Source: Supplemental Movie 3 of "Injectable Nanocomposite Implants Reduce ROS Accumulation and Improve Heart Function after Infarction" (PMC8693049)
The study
The authors culture neonatal rat ventricular cardiac cells in small droplets (about 2 µl) of a hydrogel made from decellularized omentum, either plain (pristine) or mixed with gold nanoparticles (composite), as injectable cardiac implants. They test how the implants behave electrically and mechanically.

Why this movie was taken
It belongs to a set of three movies (S1-S3) cited with the excitation threshold test, done 1 and 2 weeks after cell encapsulation. Implants sat in medium at 37 °C between two carbon electrodes 1 cm apart and received 50 ms square pulses at 1 or 2 Hz, starting at 1 V and raised in 1 V steps. Imaging was on an inverted fluorescence microscope, with acquisition at 100 frames per second; playback speed is not stated. Single green panel; the green signal is not identified in the text. An 'Off' label is printed in the first frame, probably the stimulation state. Scale bar 100 µm. Unsure: whether this implant is pristine or composite, its age, and the voltage and frequency used.

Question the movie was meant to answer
How, if at all, does the implant respond to the external electrical field?

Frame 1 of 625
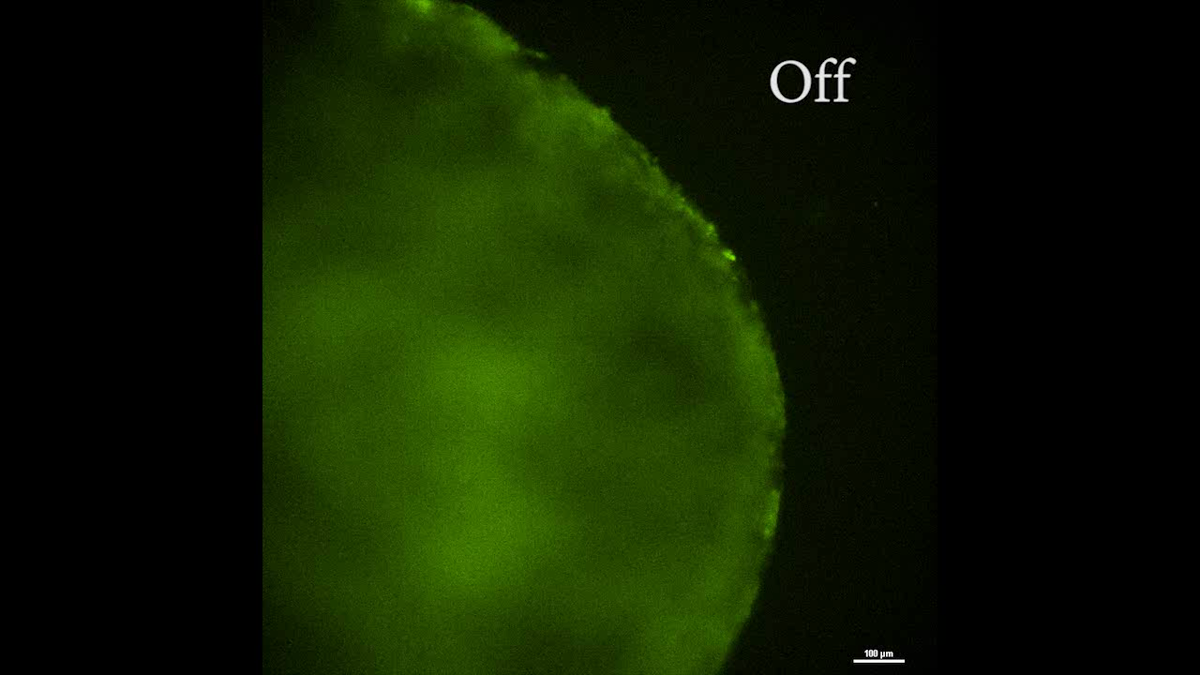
The implant is a droplet of omentum-derived hydrogel populated by neonatal rat ventricular cells, and this frame shows part of its rounded margin. Such isolates normally contain cardiomyocytes along with fibroblasts and other non-muscle cells. In cardiac muscle generally, depolarization opens L-type calcium channels, the entering calcium triggers further release from the sarcoplasmic reticulum, and the myofilaments shorten; gap junctions pass the excitation to neighbouring cells. Neonatal cardiomyocytes can also fire on their own, so beating alone would not prove capture by the field.

The experiment asks whether 50 ms pulses at 1 or 2 Hz can depolarize enough coupled cells to make the implant respond in step. The fluorescence is unidentified; it is probably a calcium dye, in which case a synchronous flash would report a shared calcium transient, while inward movement of the margin would report contraction.

The label reads "Off", so the field is presumably not applied and this is the baseline. The implant holds a smooth, convex edge, with small bright spots along it that are probably cells or clusters near the surface. Deeper tissue glows unevenly, blurred by its thickness, so individual cells cannot be resolved there. One frame cannot show whether the cells are resting or between spontaneous beats.

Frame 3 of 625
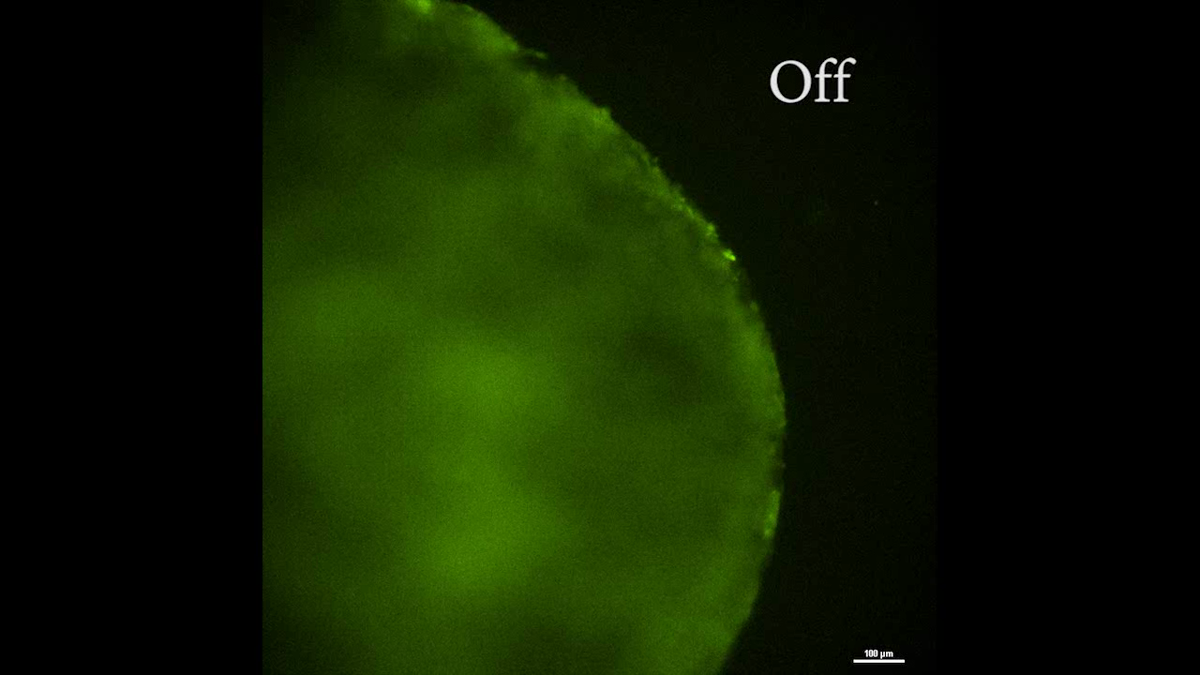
The implant shows no beat or calcium rise over these two frames: its margin stays in place, the bright cells or clusters along the edge neither shift nor flare, and the glow of the deeper tissue differs only by grain that is no larger than image noise. The label still reads "Off", so this fits an unstimulated baseline.

The interval is too short to call the tissue quiescent. It spans about 20 ms if every acquired frame is shown, or about 80 ms if the file plays in real time near 25 frames per second, whereas calcium transients in neonatal rat cardiomyocytes generally last a few hundred milliseconds and spontaneous beats can be a second or more apart. What can be said is that no fast upstroke, the steep phase when calcium floods the cytosol, falls within this window. A longer stretch without the field is needed to tell whether the cells pace themselves.

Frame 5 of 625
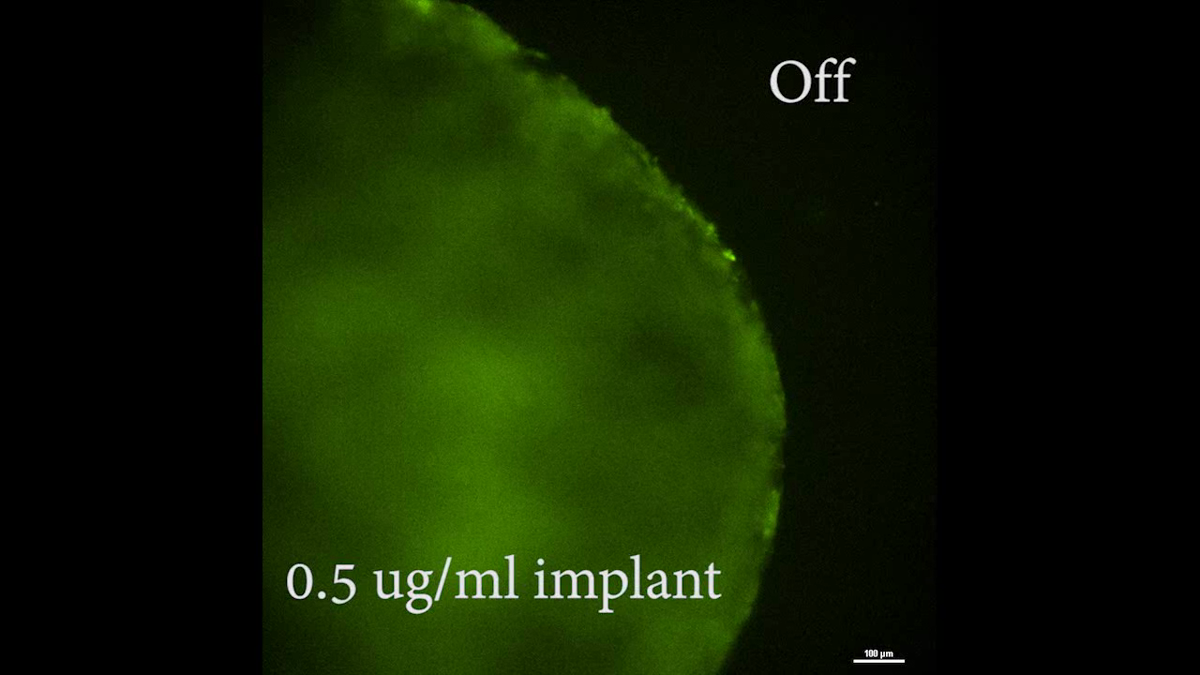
The implant stays at rest, as far as these frames can show: its margin keeps its curve, the bright cells or clusters along the edge hold their positions, and the deeper tissue shows no calcium-like flash. The stimulation label still reads "Off", so this only extends the unstimulated baseline slightly and cannot rule out slow spontaneous beating.

What is new is the identity of the tissue. A caption now reads "0.5 ug/ml implant", which most likely gives the gold nanoparticle concentration and makes this a composite rather than a pristine droplet, although the caption does not name the substance. In other engineered cardiac tissues, gold in the matrix has been linked to more connexin 43 and better electrical coupling, probably because conductive particles help bridge insulating matrix between cells. If that holds here, the cells could be recruited together at a lower voltage, but nothing in this resting baseline tests it.

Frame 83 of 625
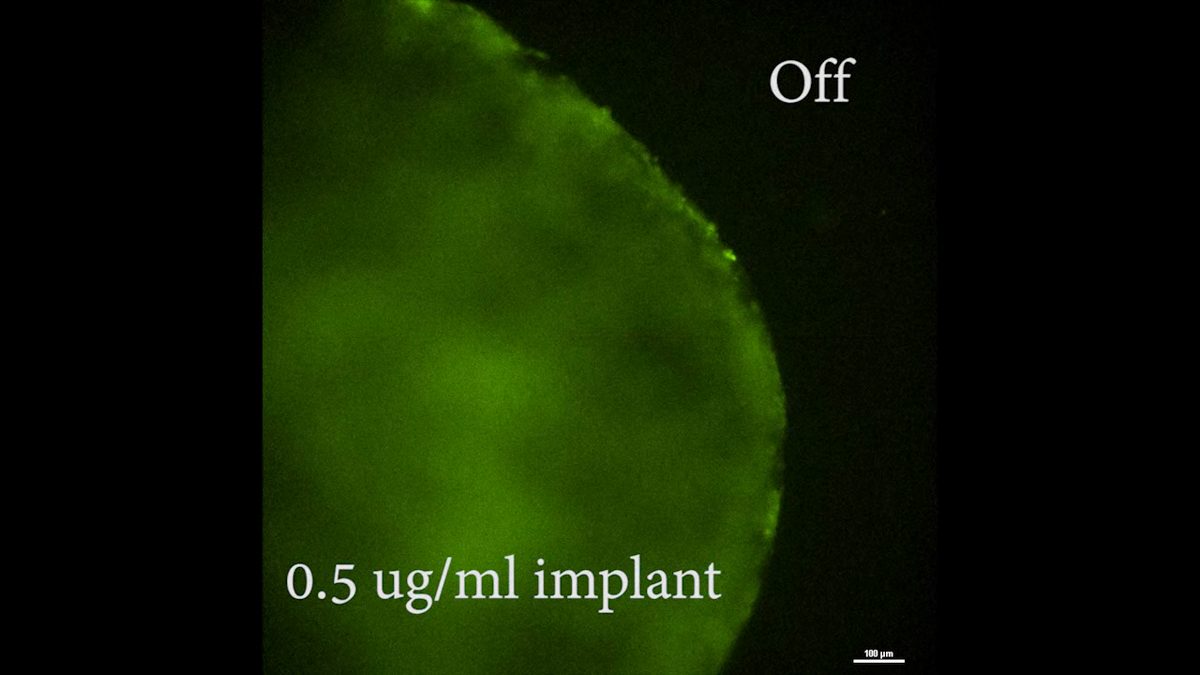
The implant stays electrically and mechanically quiet while the field is still labelled "Off". Across these 78 frames its margin moves by less than about 2 µm, a slow outward creep, and neither the bright cells along the edge nor the deeper tissue brighten in any transient.

This baseline is more informative than the earlier ones. It covers about 3 s if the file plays in real time near 25 frames per second, or 0.8 s if every acquired frame is shown; either is long enough that a tissue-wide calcium transient of a few hundred milliseconds should have shown, if the fluorescence is indeed a calcium dye. So the cells are not firing together at a fast spontaneous rate. Slower pacing, with several seconds between beats, remains possible, as do small local transients hidden in the out-of-focus glow.

The cardiomyocytes are probably resting at a stable diastolic potential, with calcium held in the sarcoplasmic reticulum, but the same stillness would come from unresponsive cells; only the pulses can separate these.

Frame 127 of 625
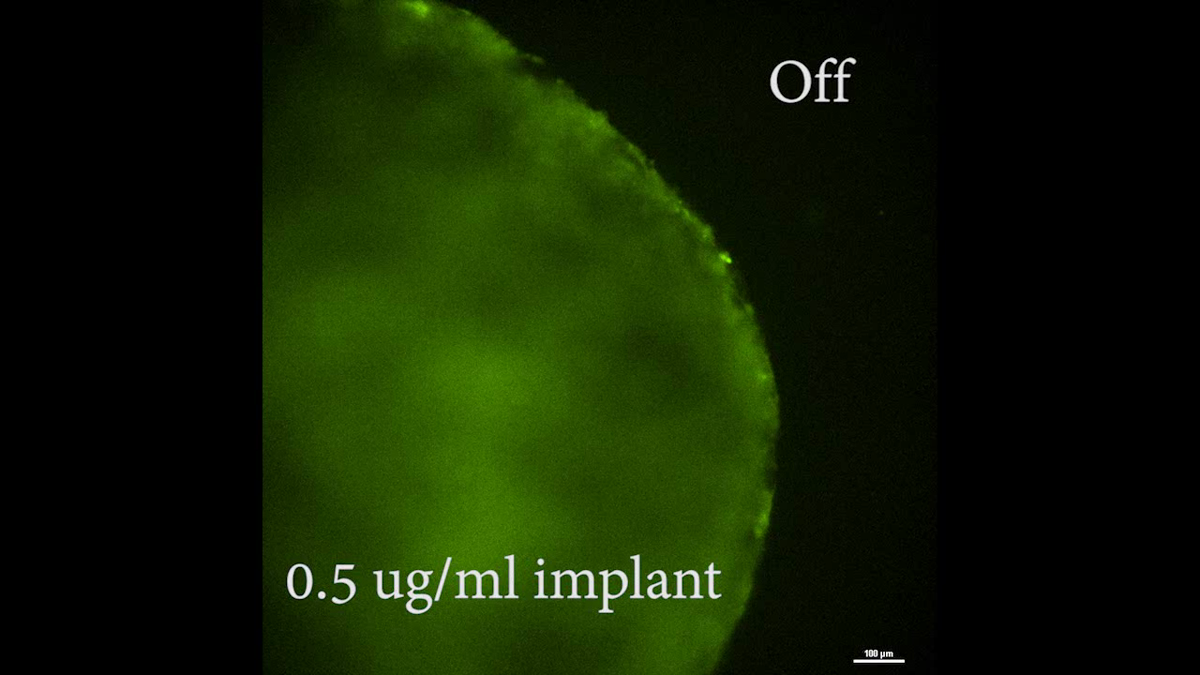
The implant now fires and contracts while the label still reads "Off". After holding still through frame 121, an edge cell above the lower cluster brightens by about 40% at frame 123, when the margin has moved only about 4 µm; the margin then draws inward by roughly 10-18 µm by 127, most beside the lower cell cluster. Light ahead of movement is the order of excitation-contraction coupling, in which released calcium activates the myofilaments, so the fluorescence probably reports calcium. The tissue behind the rim brightens by about 6%, along the whole visible margin including its uppermost part, which suggests that most surface cells were excited within about 0.1 s of each other.

The upper flank, the brightest cell and the lower cluster each move in their own direction toward the interior, so the tissue is shortening rather than the field drifting. Near 25 frames per second the movement takes about 0.2 s, which suits myofilament shortening and is far too fast for hydrogel compaction. A spontaneous beat and a pulse just ahead of a label change are both possible; unresponsive cells are ruled out.

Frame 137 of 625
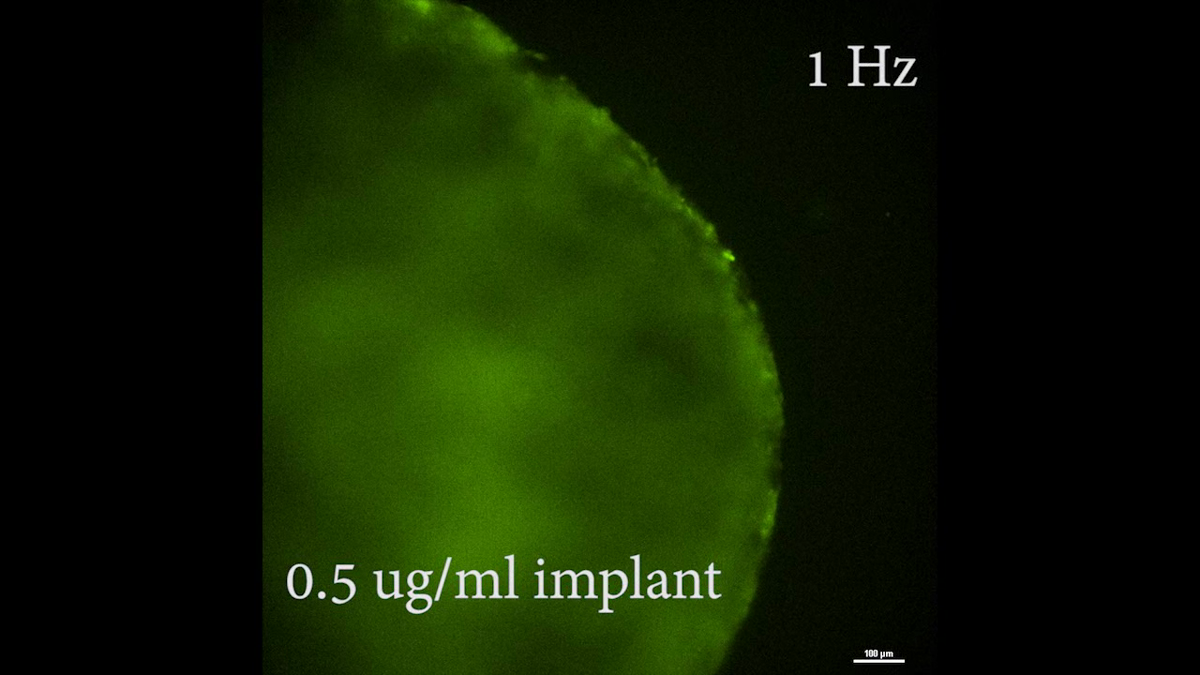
The implant relaxes after its contraction: the margin is furthest in at frame 129, about 16 µm from rest on average, then moves back outward by roughly 11 µm through frame 137, most beside the lower cell cluster and less along the upper margin. Near 25 frames per second this takes about 0.3 s, which suits cardiac relaxation. The edge cell above the lower cluster dims over the same frames but is still well above its resting brightness, as expected while SERCA and the sodium-calcium exchanger clear cytosolic calcium. Elastic recoil of the hydrogel probably helps restore the shape.

The label changed to "1 Hz" by frame 129, about 0.2 s after the edge cell lit up. The first pulse may therefore have triggered this beat, with the label slightly late. Repeats about one second apart would support capture. The deeper tissue brightens by only about 1%, so the calcium signal comes mainly from cells near the rim, with the deep part probably blurred or less active.

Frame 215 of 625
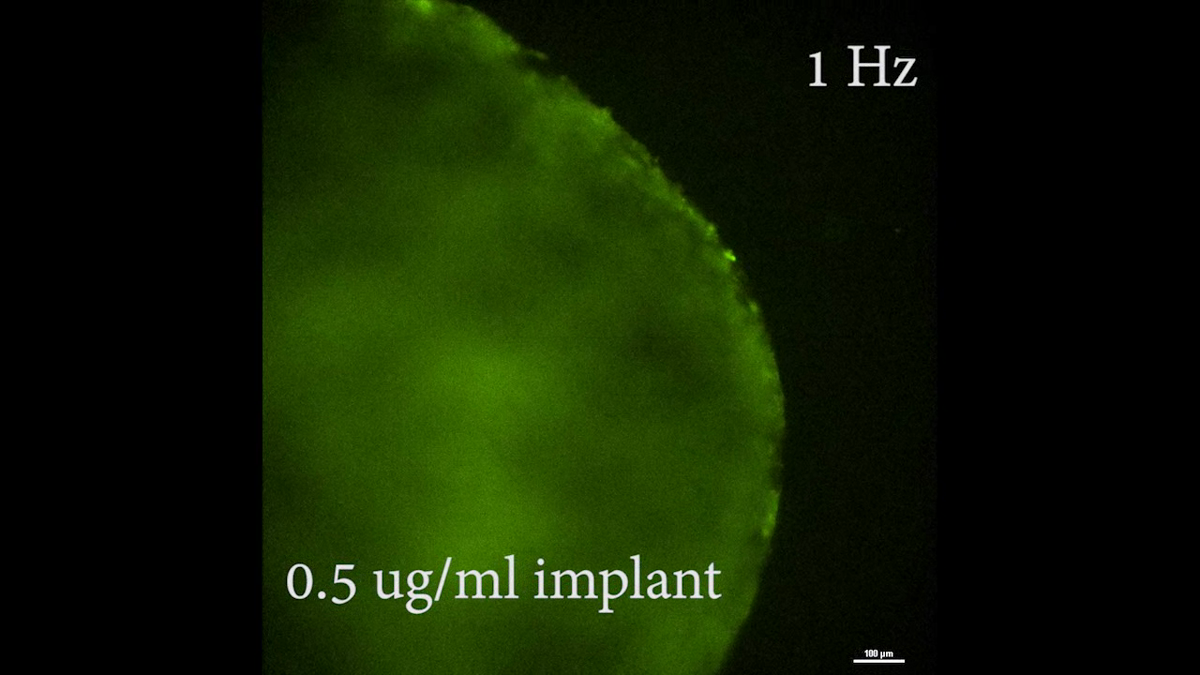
The implant now beats repeatedly under the "1 Hz" label. Its margin is drawn in by 12-15 µm at frames 153, 179 and 203 and returns almost to rest between, so with the first contraction at 129 the beats come about 25 frames apart. If each pulse gives one beat, the movie plays at about 25 frames per second; the quiet "Off" period then lasted almost 5 s, and the first contraction was very likely triggered by the first pulse.

The pulses are probably depolarizing cardiomyocytes past threshold, with gap junctions helping recruit neighbours. Each beat starts with a rise in the edge cell above the lower cluster: at frame 147 it has brightened by about a fifth while the margin has moved less than 1 µm. That timing makes movement into focus a poor explanation and a calcium transient a good one. The rise recurs along the whole rim. Between beats the cell falls only to about 1.2 times its brightness before the pulses, so calcium is probably not fully cleared in the second available.

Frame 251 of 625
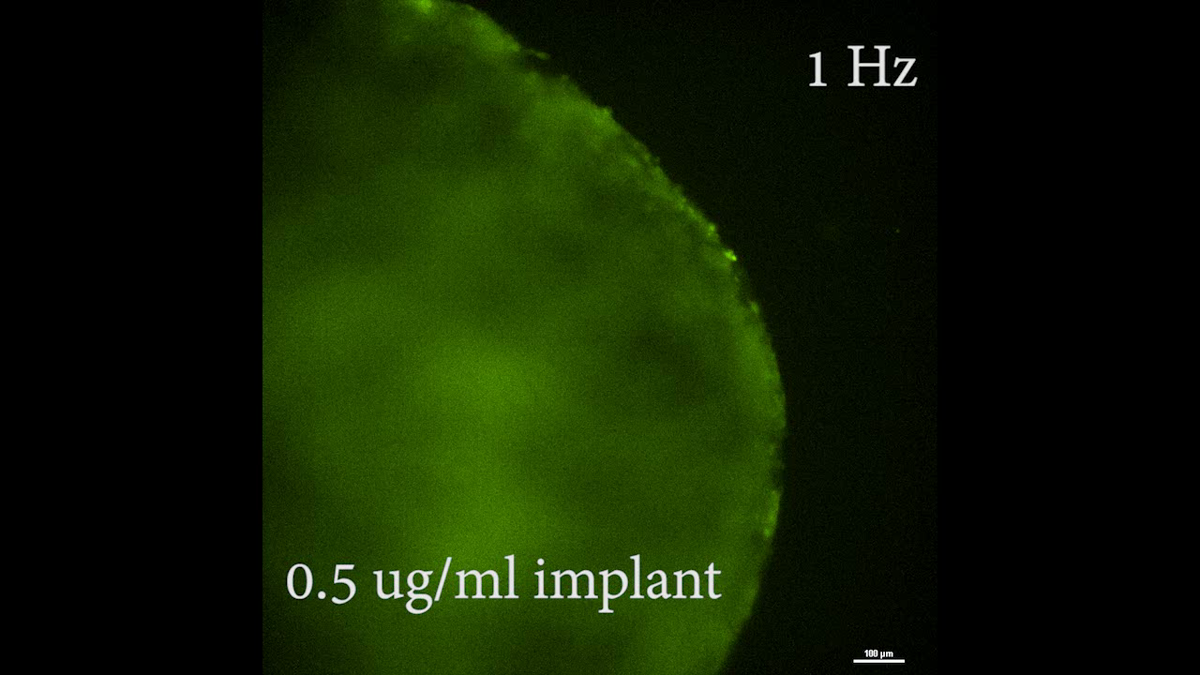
The implant delivers another beat under the "1 Hz" label and then rests. The edge cell above the lower cluster lights up at frame 223, the margin follows and is furthest in at about 229, by roughly 15 µm, and it is nearly back out by 241-251. This contraction comes about 25 frames after the one at 203, which followed 179 by about the same interval. That regularity, after the long quiet "Off" period, strengthens the case that each pulse captures the cardiomyocytes.

At the inferred 25 frames per second, shortening takes about 0.3 s and the whole beat about 0.8 s, so mechanical rest between 1 Hz pulses is brief. Calcium lags behind the mechanics: the edge cell is still dimming when the margin has almost stopped, compatible with reuptake into the sarcoplasmic reticulum continuing through diastole.

The speck in the medium moves about 10 µm with the beat and returns, probably carried by fluid, since the parts of the rim move in different directions and cannot share one whole-field shift. The deeper tissue again brightens only slightly.

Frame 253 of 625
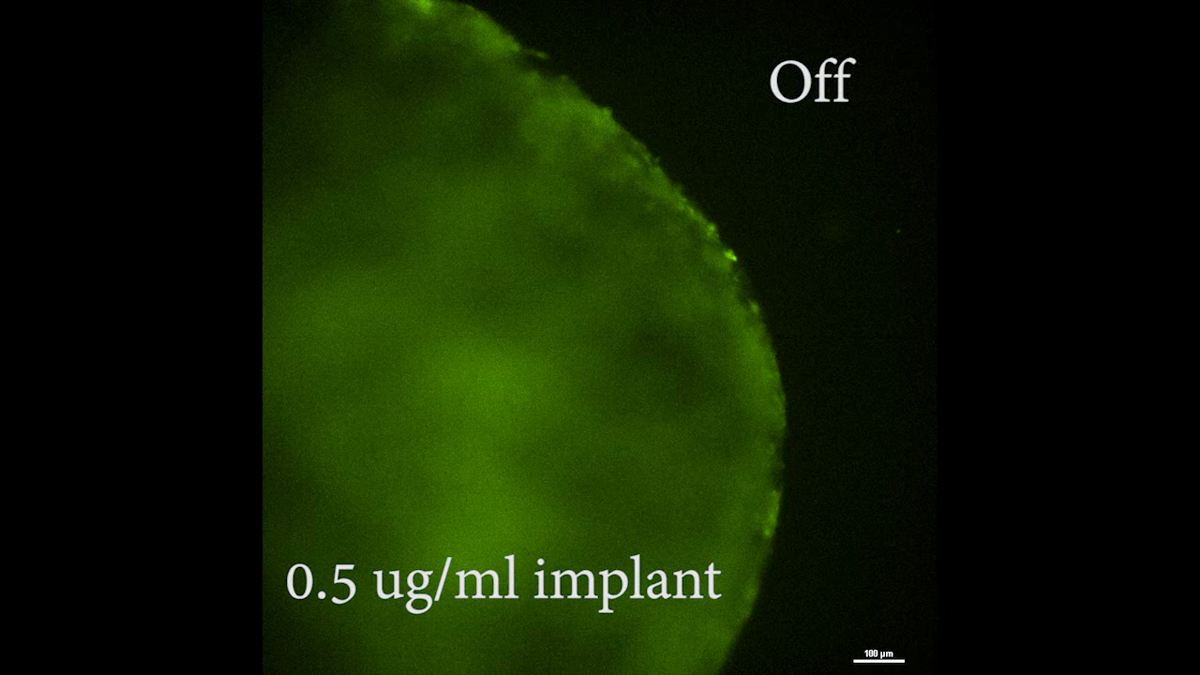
The implant stays relaxed as the label changes from "1 Hz" to "Off" at frame 252. Its margin and the bright edge cells hold essentially the same positions as in frame 251, and the edge cell above the lower cluster shows no new flash, only its slow decline.

The timing makes this stillness useful. The earlier beats began near frames 122, 147, 172, 197 and 222, so the next should have begun near 247 and be close to full shortening now. Instead the tissue is still easing outward by a fraction of a micrometre. That is what captured cells would do if the next pulse were withheld, whereas cells pacing themselves at this rate should be contracting. The label change trails the missing beat by about 0.2 s, the same lag it had behind the first beat, so five beats probably answered five pulses. The cardiomyocytes are probably near diastolic potential with calcium still returning to the sarcoplasmic reticulum; continued quiet over the next second or more would make field capture much more secure.

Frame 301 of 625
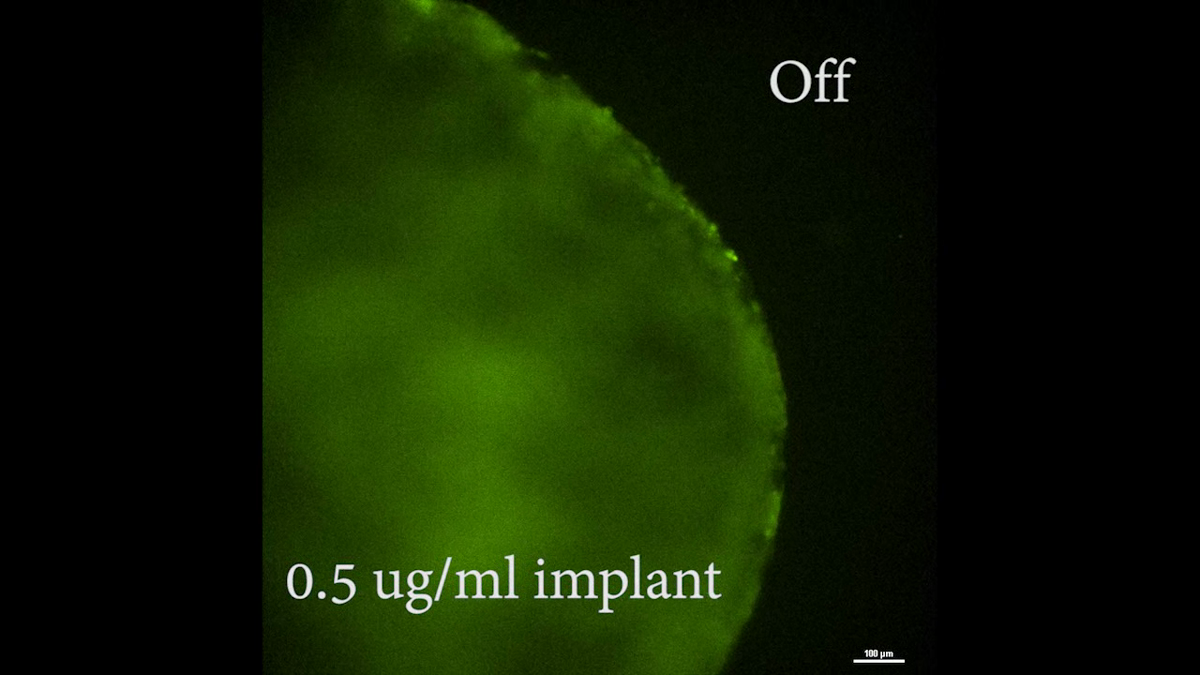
The implant falls silent once the field is withdrawn. Under the "Off" label its margin makes no inward stroke from frame 253 to 301 and only creeps outward by about 2 µm, and the edge cell above the lower cluster dims smoothly to its level before the pulses. At the inferred 25 frames per second this is about 2 s, in which two beats of a continuing rhythm would have shown.

Quiet before the pulses, regular beats during them and quiet again afterwards make field capture the best explanation. The cardiomyocytes probably lack a pacemaker depolarization fast enough to reach threshold at once by themselves. Pacing can suppress automaticity briefly, but the long quiet before stimulation suggests slow intrinsic firing anyway. The fall of the calcium-like signal probably shows the residue left by repeated beats being cleared by SERCA and the sodium-calcium exchanger, leaving the cells excitable for renewed pulses.

